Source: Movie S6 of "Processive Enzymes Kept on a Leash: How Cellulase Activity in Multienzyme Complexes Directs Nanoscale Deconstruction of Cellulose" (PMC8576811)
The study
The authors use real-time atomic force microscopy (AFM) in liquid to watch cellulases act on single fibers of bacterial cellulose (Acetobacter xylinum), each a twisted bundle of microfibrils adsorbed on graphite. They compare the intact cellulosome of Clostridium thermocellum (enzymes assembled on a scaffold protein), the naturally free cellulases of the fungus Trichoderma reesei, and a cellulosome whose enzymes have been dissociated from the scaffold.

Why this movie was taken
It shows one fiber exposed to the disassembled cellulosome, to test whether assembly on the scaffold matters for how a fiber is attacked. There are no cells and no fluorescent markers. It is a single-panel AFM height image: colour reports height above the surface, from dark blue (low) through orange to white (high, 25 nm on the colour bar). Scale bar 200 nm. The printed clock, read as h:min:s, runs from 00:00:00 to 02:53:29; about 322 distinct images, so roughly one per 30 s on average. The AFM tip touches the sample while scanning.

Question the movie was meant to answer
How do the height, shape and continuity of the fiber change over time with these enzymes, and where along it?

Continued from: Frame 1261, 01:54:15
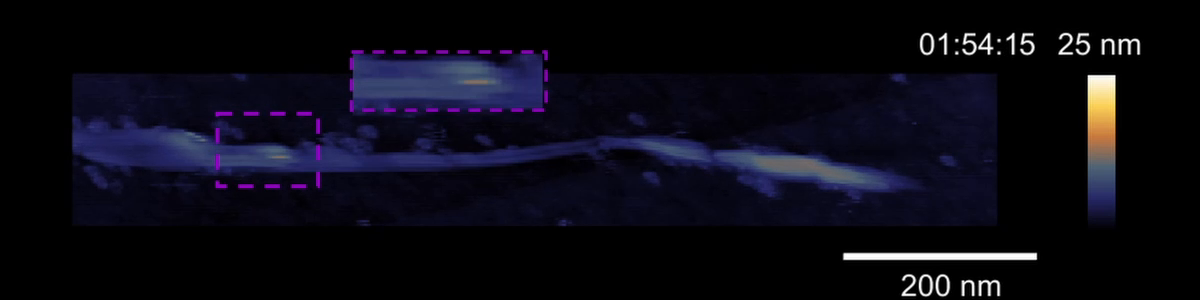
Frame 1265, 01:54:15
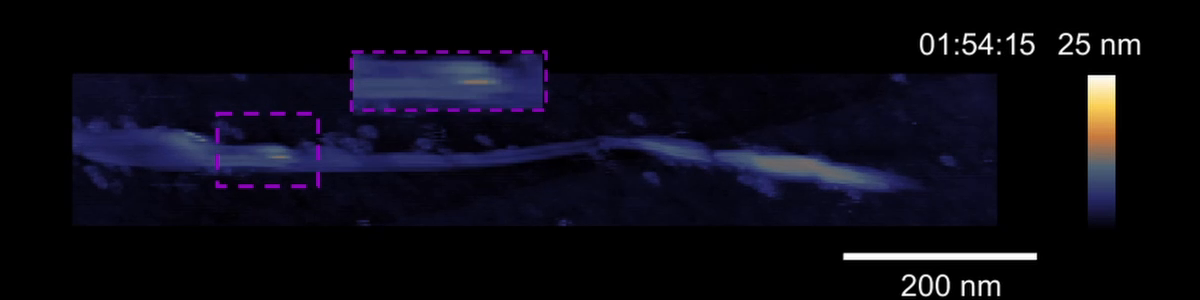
The fiber has not changed: the clock and cellulose surface are identical, so this is the same scan held while the authors draw attention to the first shoulder. It adds no time for hydrolysis, and cannot show whether the sharp line there is a last microfibril stub or bound protein, or whether the latest thinning will last.

The held scan does show how unevenly the fiber has been thinned. The low bridge still joins both halves, while in the taller segment a narrow crosswise notch separates two higher stacks of microfibrils, with a lower layer continuing beneath it. Upper microfibrils probably end on either side of this notch, which would expose chain ends to exoglucanases, although a twist in the bundle or a break helped by the tip could contribute. If enzymes are working there, the notch should widen or deepen in later scans; so far it is a weak point rather than a cut.

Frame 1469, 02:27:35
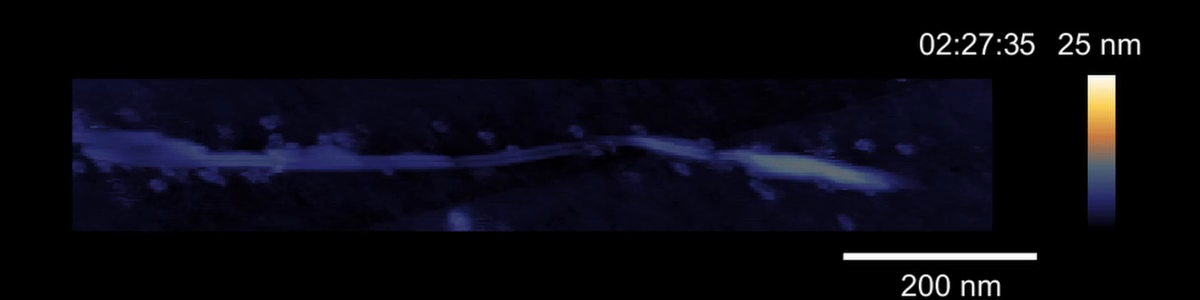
The bridge loses cellulose lengthwise, its thinning spreading from the kink toward the blunt end. At 01:59:58 the stretch beside the kink is already low and a faint step lies near the bridge's middle. Between about 02:04 and 02:12 the rest of the bridge drops too, so by 02:10:35 a distinct step has moved some 70 to 80 nm to the bridge's shoulder end. From there toward the kink, over roughly 150 nm, the bundle is only about 3 nm high and shows two thin strands, ragged beside the kink at 02:27:35. Enzymes have probably stripped upper microfibrils from this stretch and exposed the bundle's inner division. The step then barely moves, so the remaining layers resist again. Clusters gather beside the step around 02:10, as it passes, and mostly leave by 02:27, so some may be productive, but the thinning began before that crowd and the link is only suggestive.

This front runs opposite to the earlier retreat of the taller segment. *C. thermocellum* has exoglucanases for both chain ends, Cel48S for reducing ends and Cel9K for non-reducing ends (PMC5651568), so two directions need no special explanation, though peeling by the tip could also work both ways.

The first shoulder's upper material is largely gone by 02:10:35 and does not return, confirming lasting loss there. The taller segment's ridge also lowers, clearest between 01:59:58 and 02:10:35, and its notch looks more open. The fiber still appears joined, though barely at the kink, and the thin end shows no clear recession.

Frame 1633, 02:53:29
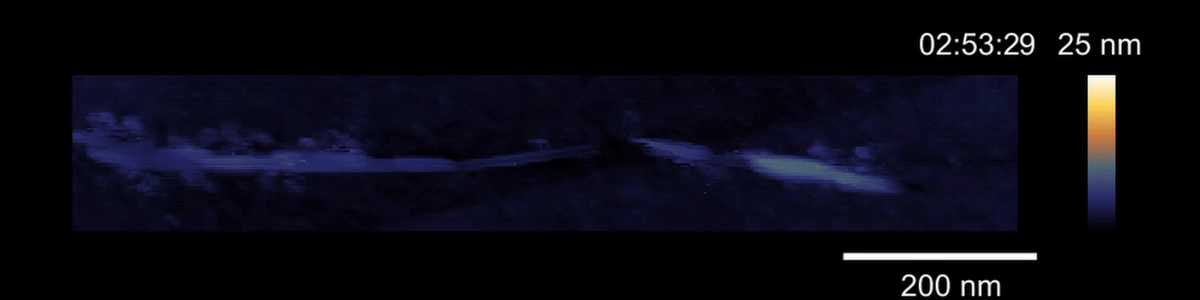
The fiber is finally cut through, at the kink where the bridge met the taller segment. A low thread still joins the halves at 02:30:19. By about 02:30:44 it has broken up, with lumps in its place that could be enzyme clusters or cellulose fragments; these bridge the break in some scans without restoring a continuous strand. They clear by 02:53:29, leaving a bare gap of about 40 nm. Enzymes had probably thinned this strained stretch to its last microfibrils over the preceding hour and a half, so final failure could be quick, perhaps helped by the tip.

The new end of the taller segment becomes pointed and its stack lowers, consistent with exoglucanases attacking exposed chain ends. The stack's apparent tilt and shortening at 02:46:45 partly reverse, so some of that is movement or scan distortion. The notch widens into a low stretch still joining the two stacks. The bridge fades further toward its cut end, especially after about 02:37, but its step barely moves and the thin end shows no clear recession, so severing came from within.

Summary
The cellulose fiber, a twisted bundle of crystalline microfibrils, resists the free enzymes for about half an hour and then thins lengthwise, partly in bursts. Endoglucanases probably create internal chain ends that exoglucanases strip, loosening microfibrils; the AFM tip may help remove them.

A first slight lowering shows beside the crest at about 00:33. From 00:36 both the first shoulder and the crest lose height. The crest, initially at or above 25 nm, loses its blunt-end side fastest from about 00:49 and leaves the saturated range by 00:53:09. By 00:55:35 a low bridge and kink have formed, the last step within about one scan, so the bundle rearranged as well as eroded. The mound beside the bridge is mostly gone by 00:59:33, by when the fiber has lost more than half its measurable volume.

Thinning then spreads slowly from the kink both ways. The taller segment draws back about 100 nm by 01:14:53. The bridge wears down from its kink side, from about 6 nm to under 3 nm by 01:54, and the thinned stretch reaches the bridge's shoulder end by about 02:12. The first shoulder frays and thins between 01:41 and 02:10. The fiber is severed at the kink at about 02:31, and a gap of about 40 nm remains at 02:53:29.

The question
The movie answers partly. Height loss is clear: the saturated crest at 00:00:00 is reduced at 00:51:19 and replaced by a low bridge at 01:01:31, and only one stack stays moderately high at 02:53:29. The fiber thins layer by layer over stretches of roughly 50 to 150 nm, unevenly, at the crest, shoulders, bridge and taller segment. Continuity holds for about two and a half hours, then fails internally at the kink, where little cellulose was left. The thin end shows no clear recession beyond its faint tip; the blunt end later meets the scan boundary.

So these dissociated enzymes mainly ablate surface layers, and the late break follows from that thinning. In the authors' other movies, free fungal cellulases likewise thin a fiber along its length, whereas with the intact cellulosome tall pieces become isolated while still high. This suggests that assembly matters for how a fiber is attacked, but one fiber each, without an enzyme-free movie, cannot prove it or show how much the tip contributed.

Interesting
1. Lag and bursts: surface layers may resist until a defect opens, after which several microfibrils leave together; the bridge, by contrast, wears down slowly. The timing is clear, the mechanism uncertain. Scanning without enzyme and at varied tip force, then comparing height traces over many fibers, would separate hydrolysis from tip damage.

2. Two directions from one weak point: the tall crest collapses early, then loss spreads from the kink toward both ends. Exoglucanases specific for opposite chain ends, both present in *C. thermocellum* (PMC5651568), could explain this, as could strain at the kink. I am confident of the pattern but not of its cause. Adding Cel48S or Cel9K separately with an endoglucanase would test it.

3. Clusters with and without thinning: rounded clusters gather beside the fiber after about an hour, mostly with no erosion beside them, though some sit at the kink and at the bridge's moving step. They may be aggregated, unproductively bound or active enzymes, but their identity is unproven. Labelled wild-type and catalytically inactive enzymes, imaged by combined AFM and fluorescence, could show whether residence predicts cellulose loss.

